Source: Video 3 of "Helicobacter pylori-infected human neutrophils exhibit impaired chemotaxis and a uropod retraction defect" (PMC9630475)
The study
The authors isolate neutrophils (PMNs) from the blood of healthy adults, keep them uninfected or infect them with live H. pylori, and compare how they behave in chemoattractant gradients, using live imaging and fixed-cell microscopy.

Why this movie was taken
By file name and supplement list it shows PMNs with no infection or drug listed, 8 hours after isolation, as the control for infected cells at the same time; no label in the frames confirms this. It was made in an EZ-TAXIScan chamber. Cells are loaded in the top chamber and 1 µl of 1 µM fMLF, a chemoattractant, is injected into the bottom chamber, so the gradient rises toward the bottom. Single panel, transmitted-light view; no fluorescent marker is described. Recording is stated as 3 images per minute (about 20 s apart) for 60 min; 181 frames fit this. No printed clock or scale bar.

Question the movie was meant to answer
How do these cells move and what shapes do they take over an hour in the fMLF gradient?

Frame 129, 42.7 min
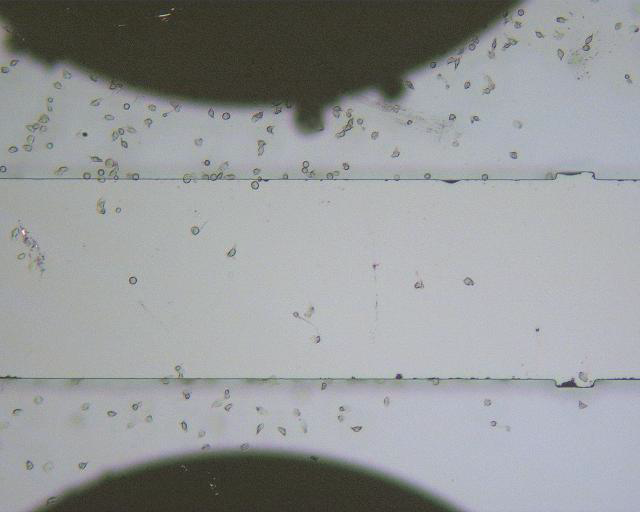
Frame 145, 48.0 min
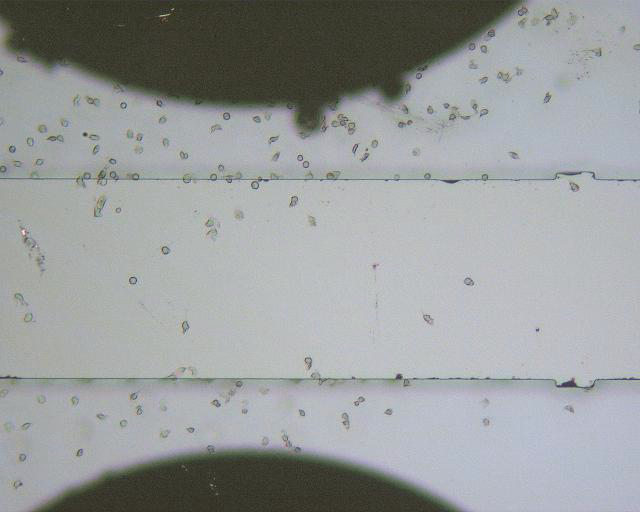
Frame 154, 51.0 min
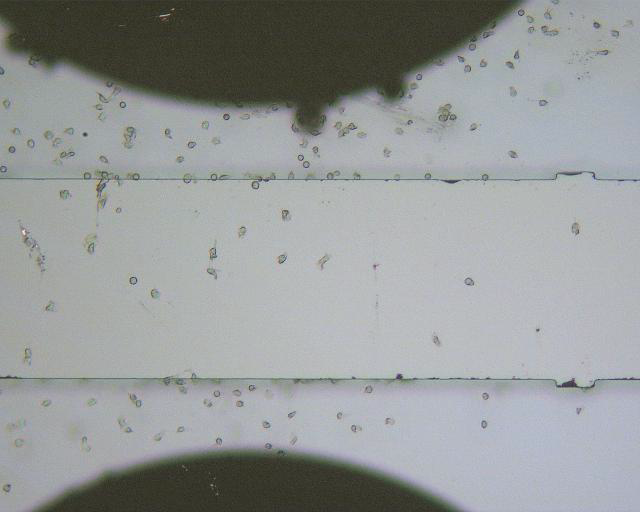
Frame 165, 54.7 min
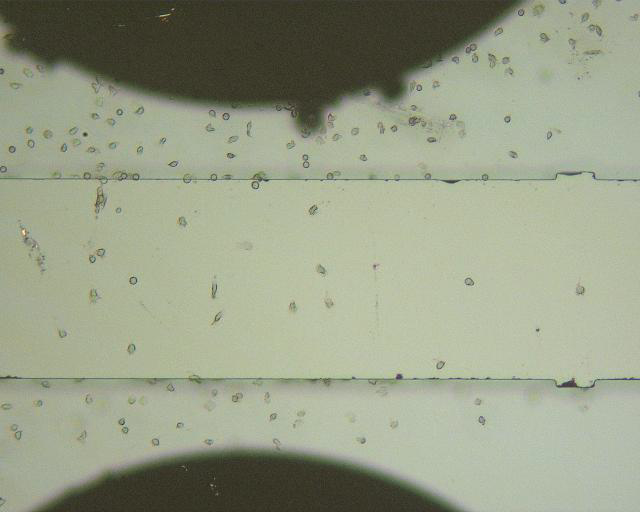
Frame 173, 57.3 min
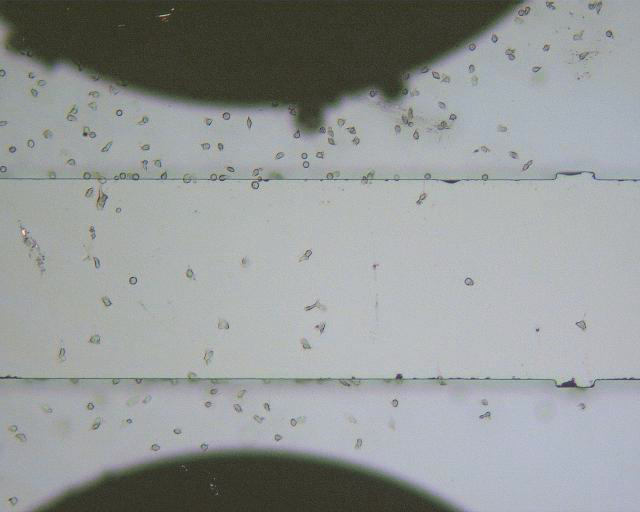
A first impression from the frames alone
Transient neutrophil clusters form at several places as the second wave enters. Frames: between about 46 and 51 min cells gather around the pillar knob, in the nearby debris patch and in at least one separate compact group. The separate group has largely dispersed by 53 min, and the knob group is looser by 54.7 min. This overlaps the renewed entry onto the terrace that begins near 45 min. Established knowledge: neutrophils can cluster through LTB4 relay. Inference: a brief well-wide relay signal could drive both clustering and the second entry wave. It could instead be cells trapped at physical features, with a coincidental influx from under the pillar. Nearly synchronous rise and fall at separate places is the part that trapping explains poorly.

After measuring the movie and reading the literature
Roaming neutrophils repeatedly bunch up behind the front
White blood cells left in the loading well bunch into small groups that form and loosen within minutes, but in this one movie the bunching comes and goes through the hour and shows no clear well-wide pulse that could be tied to the second wave of migration.

What causes these gatherings is untested: no drug, signalling reporter or replicate untreated 8-hour movie was available. What follows is about timing and place.

The first reader saw neutrophils gather at three places between 46 and 51 minutes and asked whether one relay signal both clustered them and launched a second wave. All three gatherings are real. Cells wrap the pillar knob from about frame 145, with rim occupancy reaching 0.74 at frame 149. A knot of five or six cells forms in the debris and opens by frames 158-160; a left-hand group is compact at 154 and open at 156. So two of three loosen by about 53 minutes. The knob stays occupied, and its rise starts from a dip after earlier visits.

Some numbers favour the reader. All five measured sites are busier in 46-53 minutes than in the rest of the hour, three of five have their maximum there, and two of five, knob and ledge clump, rise together at about 46 minutes. Terrace entry rises then too. But I chose those sites because cells clustered there, two of them adjoin, and the other two peak at 42 and 60 minutes.

The whole well gives no clear pulse. The area share in large clumps is highest at 33-39 minutes (0.43) and 0.31-0.34 in the window. In none of nine settings is the window highest, although it ranks fairly high for small clumps. Other knots appear near 26 and 41 minutes. Clump fraction and terrace occupancy are uncorrelated in this movie, r=0.08, though r=0.58 in Video 11. Cells near the knob and debris did not converge faster than chance; the ledge clump did once, where cells are held on a strand.

Three of five other movies show small changing groups; none of five shows this pulse tied to entry. The blebbistatin zero is uninformative because stationary cells are subtracted. Similar knobs in Videos 7 and 11 are visited earlier by one to three cells, so edges matter somewhat.

My reading is that moving neutrophils keep bunching and loosening in the well, helped by edges and perhaps short-range signals. Transient clusters are known. In Figure 1, the supplement text and the searched passages, the paper does not describe this; Figures 2-10 were not opened.

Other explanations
1) One well-wide relay pulse (about 10%). For: the site counts above; knob and terrace occupancy correlate, r=0.72 near 1 min lag. Against: no peak in total large clumps, 2 of 5 site maxima outside the window, correlation also about 0.5 at +7 and -10 min. 
2) Purely physical trapping (about 10%). For: a similar knob in V7 and V11 is visited too, smoothed maximum 0.67 and 0.28 at 24.7 min; cells held on a strand. Against: knots form and open on open floor; few cells at the V3 knob in the first 15 min. V7 reaches higher rim occupancy than V3 with only 1-3 cells, so rim occupancy is not a cell count. 
3) Independent local swarms with attraction to a focus (about 10%). For: compact knots opening in 2-3 min. Against: inward velocity at knob (+0.62±0.37 px/frame, 45-48 min) and debris (+0.61±0.38) is within the random 95% range, -0.80 to +0.84; the ledge clump exceeds it once (+1.07±0.39, 48-51 min). Linking is coarse, so weak attraction is not excluded.

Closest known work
Nearest: PMC9038224 (passages opened), a swarming review: human neutrophils swarm in vitro with LTB4 central, and in transient swarming in infected mouse tissue cells leave clusters and re-route to others. Same: short-lived clusters. Differs: defined targets or tissue and molecular evidence. Left as new: only that such groups are visible behind the front in this chamber, with no cause shown. PMC7372224 (passages opened): zebrafish wound clusters with radial speed; our radial speeds at knob and debris are not above chance. PMC8764451, PMC11201259 (abstract openings only): fMLP-induced LTB4 synthesis with Salmonella; plausibility only.

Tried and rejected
Pair counts and nearest-neighbour distance: flat, weak for the reasons given. Radial convergence: knob and debris within chance, ledge clump above it once. Drift and duplicates: excluded. First multi-movie run gave no output and was rerun. Entries per minute were not counted by tracking and not cross-correlated with nearest-neighbour distance as the first reader asked; band occupancy and clump fraction were used instead.

